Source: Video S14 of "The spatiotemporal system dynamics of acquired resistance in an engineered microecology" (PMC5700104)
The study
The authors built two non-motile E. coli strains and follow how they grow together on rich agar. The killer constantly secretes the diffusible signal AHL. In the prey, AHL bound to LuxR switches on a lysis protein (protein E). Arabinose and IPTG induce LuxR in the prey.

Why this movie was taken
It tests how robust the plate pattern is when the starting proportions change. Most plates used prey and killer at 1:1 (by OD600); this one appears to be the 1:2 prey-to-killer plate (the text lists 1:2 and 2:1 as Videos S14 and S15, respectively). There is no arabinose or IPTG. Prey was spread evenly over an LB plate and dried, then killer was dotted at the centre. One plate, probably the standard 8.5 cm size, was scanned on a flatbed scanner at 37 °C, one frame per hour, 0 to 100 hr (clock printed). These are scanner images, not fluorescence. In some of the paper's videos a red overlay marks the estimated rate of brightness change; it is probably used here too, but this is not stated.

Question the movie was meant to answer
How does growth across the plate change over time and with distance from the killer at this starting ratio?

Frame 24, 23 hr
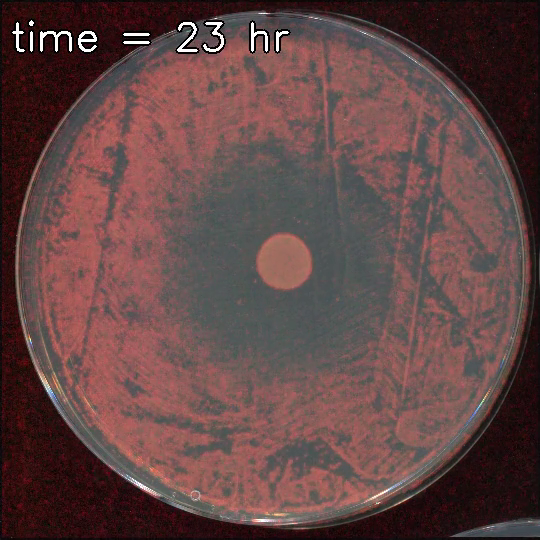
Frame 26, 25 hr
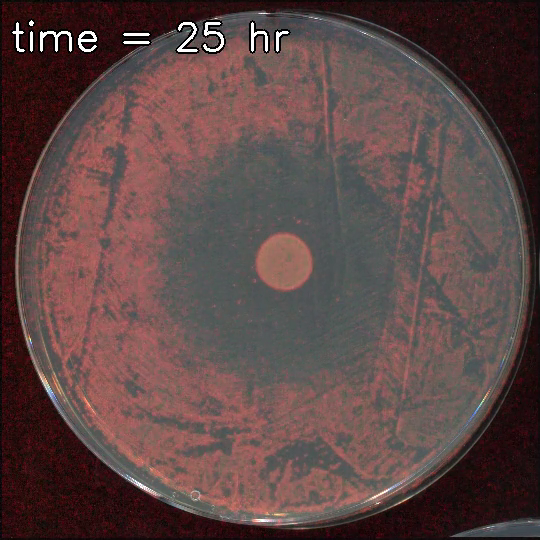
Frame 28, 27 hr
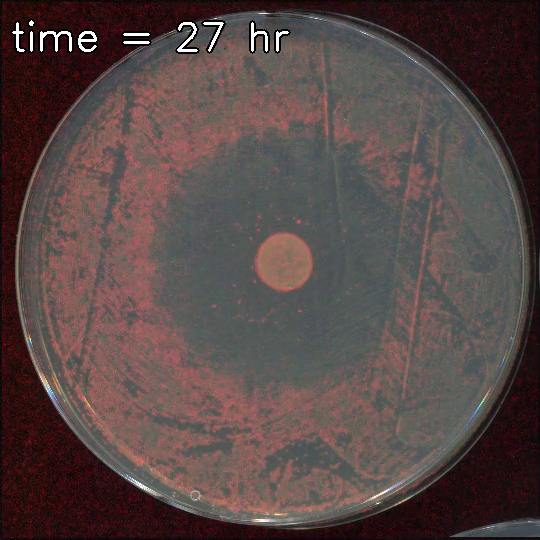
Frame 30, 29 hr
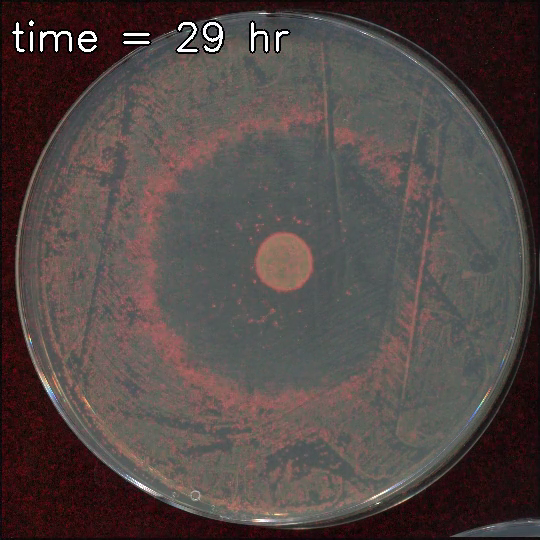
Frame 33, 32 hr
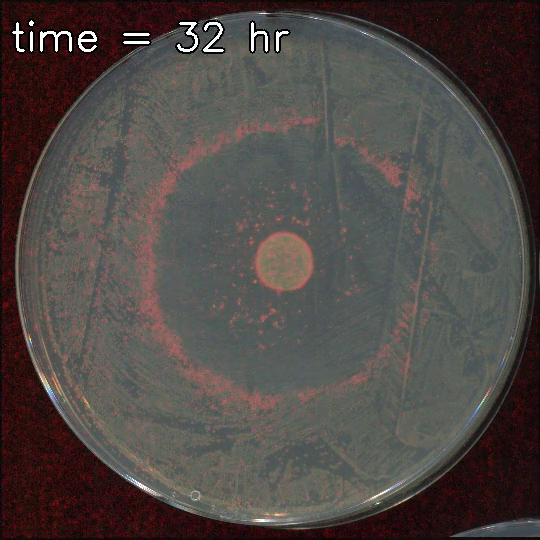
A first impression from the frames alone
Survivor colonies appear first where AHL should be highest, and their growth moves outward. Seen: foci near the killer are present by 23-25 hr, cluster mostly in the inner zone through 37-40 hr, then appear progressively farther out, with the strongest activity in the outer zone by 48 hr. Inner colonies stay visible as their signal fades. If escape simply reflected weaker dose, the outer zone should lead. Inference: early arrest near the killer leaves more nutrients for resistant mutants, or stronger killing selects them sooner. An outward-moving release, such as AHL decay or loss of LuxR activity, would produce a similar order but should not leave isolated inner colonies.

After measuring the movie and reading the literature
Survivor colonies near the killer grow first
On a plate where one E. coli strain poisons another, 622 spots that became survivor colonies brightened on average 6-10 hours earlier close to the killer than 2 cm away, but with wide scatter, and the outer ones brightened almost together rather than in a steady outward sweep.

Survivor colonies near the killer do come first, on average. I used the green channel, which the red overlay hardly alters. Over 622 colony-like spots, median half-rise runs from 37 hr beside the killer to 47 hr at 2 cm, and the trend is positive in 8 of 8 sectors. It survives correction for lawn density and early seeding, so it is not only easier detection on a thin lawn. Onset by 23-25 hr is weakly supported: a few foci are visible, but growing lawn texture crosses threshold then at every radius.

The steady outward movement is not confirmed. Colony growth peaks at 37 hr by the killer and 43 hr at 10-12 mm, then at 44-45 hr all the way to 20 mm. The rim of the zone tends to lead the ground inside it, yet by 3 hr or more in only 3 of 8 sectors. Across plates, an inward order appears in S14 and S12 and not in S15 or S16.

The inner-first trend repeats in 4 of 5 other movies: clearly in S12 and S16, weakly in S15 and S4. S9 goes the other way. I did not open the no-killer or resistant-prey movies, so absence where expected is untested.

The cause cannot be told from these images. The sensitive lawn stops growing first near the killer, and averaged by radius the colonies follow by a near-constant delay in 3 of 4 plates; in S12 the delay grows outward. But local arrest does not predict a colony's timing once radius is known, which speaks against arrest as the clock. Beyond 8 mm the time a colony takes to rise is unrelated to radius on 4 of 4 plates, 1583 colonies. Against a pure shift in timing, peak brightening rate is highest beside the killer and lowest far out, and the innermost 28 bright colonies rise faster. That leaves room for spared nutrients, the first reader's idea, although lawn density adds nothing at fixed radius. Even colony density gives no sign of more mutants under stronger killing. Strain identity, resistance and AHL level were not measured on this plate.

The source paper already notes colonies near and less so far from the killer, and speculates that growth rate rises with proximity. Its Figs 2A and S2 show early satellites on S4, and its model places resistant clusters near the killer. What remains new is modest: timing colony by colony, and rise time that is flat beyond 8 mm. Resistant colonies in a killed region and suppression of mutants by neighbours are known.

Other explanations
1. Spared nutrients / competitive release (the reader's idea), 40% as contributor. FOR: the 30 h lawn rises from 5.6 to 15 units outward; summed colony brightening falls from 19.8 to 10.4 units, and peak colony rate is 1.28 units/h by the killer, 0.9-1.15 in the middle, 0.70 at 116 px. In the brighter half the innermost 28 colonies rise in 8.5 h against 11-13 h elsewhere. AGAINST: rise time is flat beyond 8 mm; lawn density does not predict timing at fixed radius (0.01). Contrast on a thick lawn is biased down.

2. A growth pulse from the zone rim after the lawn there fades, 30% as contributor to the outer half. FOR: S14 brightness falls at 22-25 mm at 33-35 h; regrowth peaks at 39, 43, 44, 45, 46 h from 23.5 in to 17.5 mm; in S12 the rim also leads (47 h against 50 h). AGAINST: S15 is synchronous (41 h throughout), S16 has no clear inward order (41-43 h), S12 shows almost no fade. Lysis and released nutrients are untested.

3. Stronger killing selects mutants sooner, 15%. AGAINST: density no higher inside. Not separable from early arrest.

4. AHL decay or general release, 20%. FOR: colony-free ground also gains 3-4 units out to about 90 px at 36-52 h. AGAINST: separate colonies persist.

5. Killer cells spread from the dot, 10%, more for satellites. FOR: inner colonies are slightly nearer killer colour. AGAINST: blue/green 0.43-0.52 against killer 0.18. Thickness changes colour, so not decisive.

6. Earlier detection on a thinner lawn, 20% as sole cause. AGAINST: raw half-rise gives rho 0.57; partial rho 0.39.

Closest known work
Nearest: PMC5700104, the source paper (opened). Same plates, colonies near and less so far from the killer, growth rate proposed to rise with proximity. Left as new: only the per-colony timing on S14 and its repeats, and the finding that rise time is flat beyond 8 mm. That does not refute the paper's idea, since the innermost colonies rise faster in one cut of the data and S4 rise time was not measured.
PMC7737367 (opened, passages): surrounding wild-type cells suppress mutant colonies by competing for nutrient. Same principle as rival 1; no killer or distance order in the passages read.
PMC4672918 (opened, passages): resistant B. subtilis colonies emerge in a region lysed by a neighbouring Streptomyces; 50 of 60 only transiently resistant. No distance-timing in the passages read. It warns that survivors need not be mutants.
PMC6013025 (opened, passages): model of competitive release of resistant cells. Theory.
PMC8902688, PMC11840249, PMC10101107: search abstracts only (lysate effects; inner colonies in antibiotic zones).

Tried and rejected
Threshold onset: spoiled by lawn texture, so half-rise was used. Arrest as 90% of lawn level: slow creep gave 26-30 h everywhere, replaced by a fall in growth rate. Regression of half-rise on arrest over all bins: no relation in S14 (r -0.04) or S15 (r -0.29), present in S16 (0.90) and S12 (0.69); killer glow corrupts the innermost bins of S14 and S15 (arrest 53 and 45 h), so a check starts at 8 mm, which also drops the closest colonies. Local arrest as predictor: failed. Single rim front: only 3 of 8 sectors lead by 3 h or more and 2 of 4 plates. Colour as strain test: undecided. S9 trend is opposite, on small contrasts (5-7 units) over a full lawn.

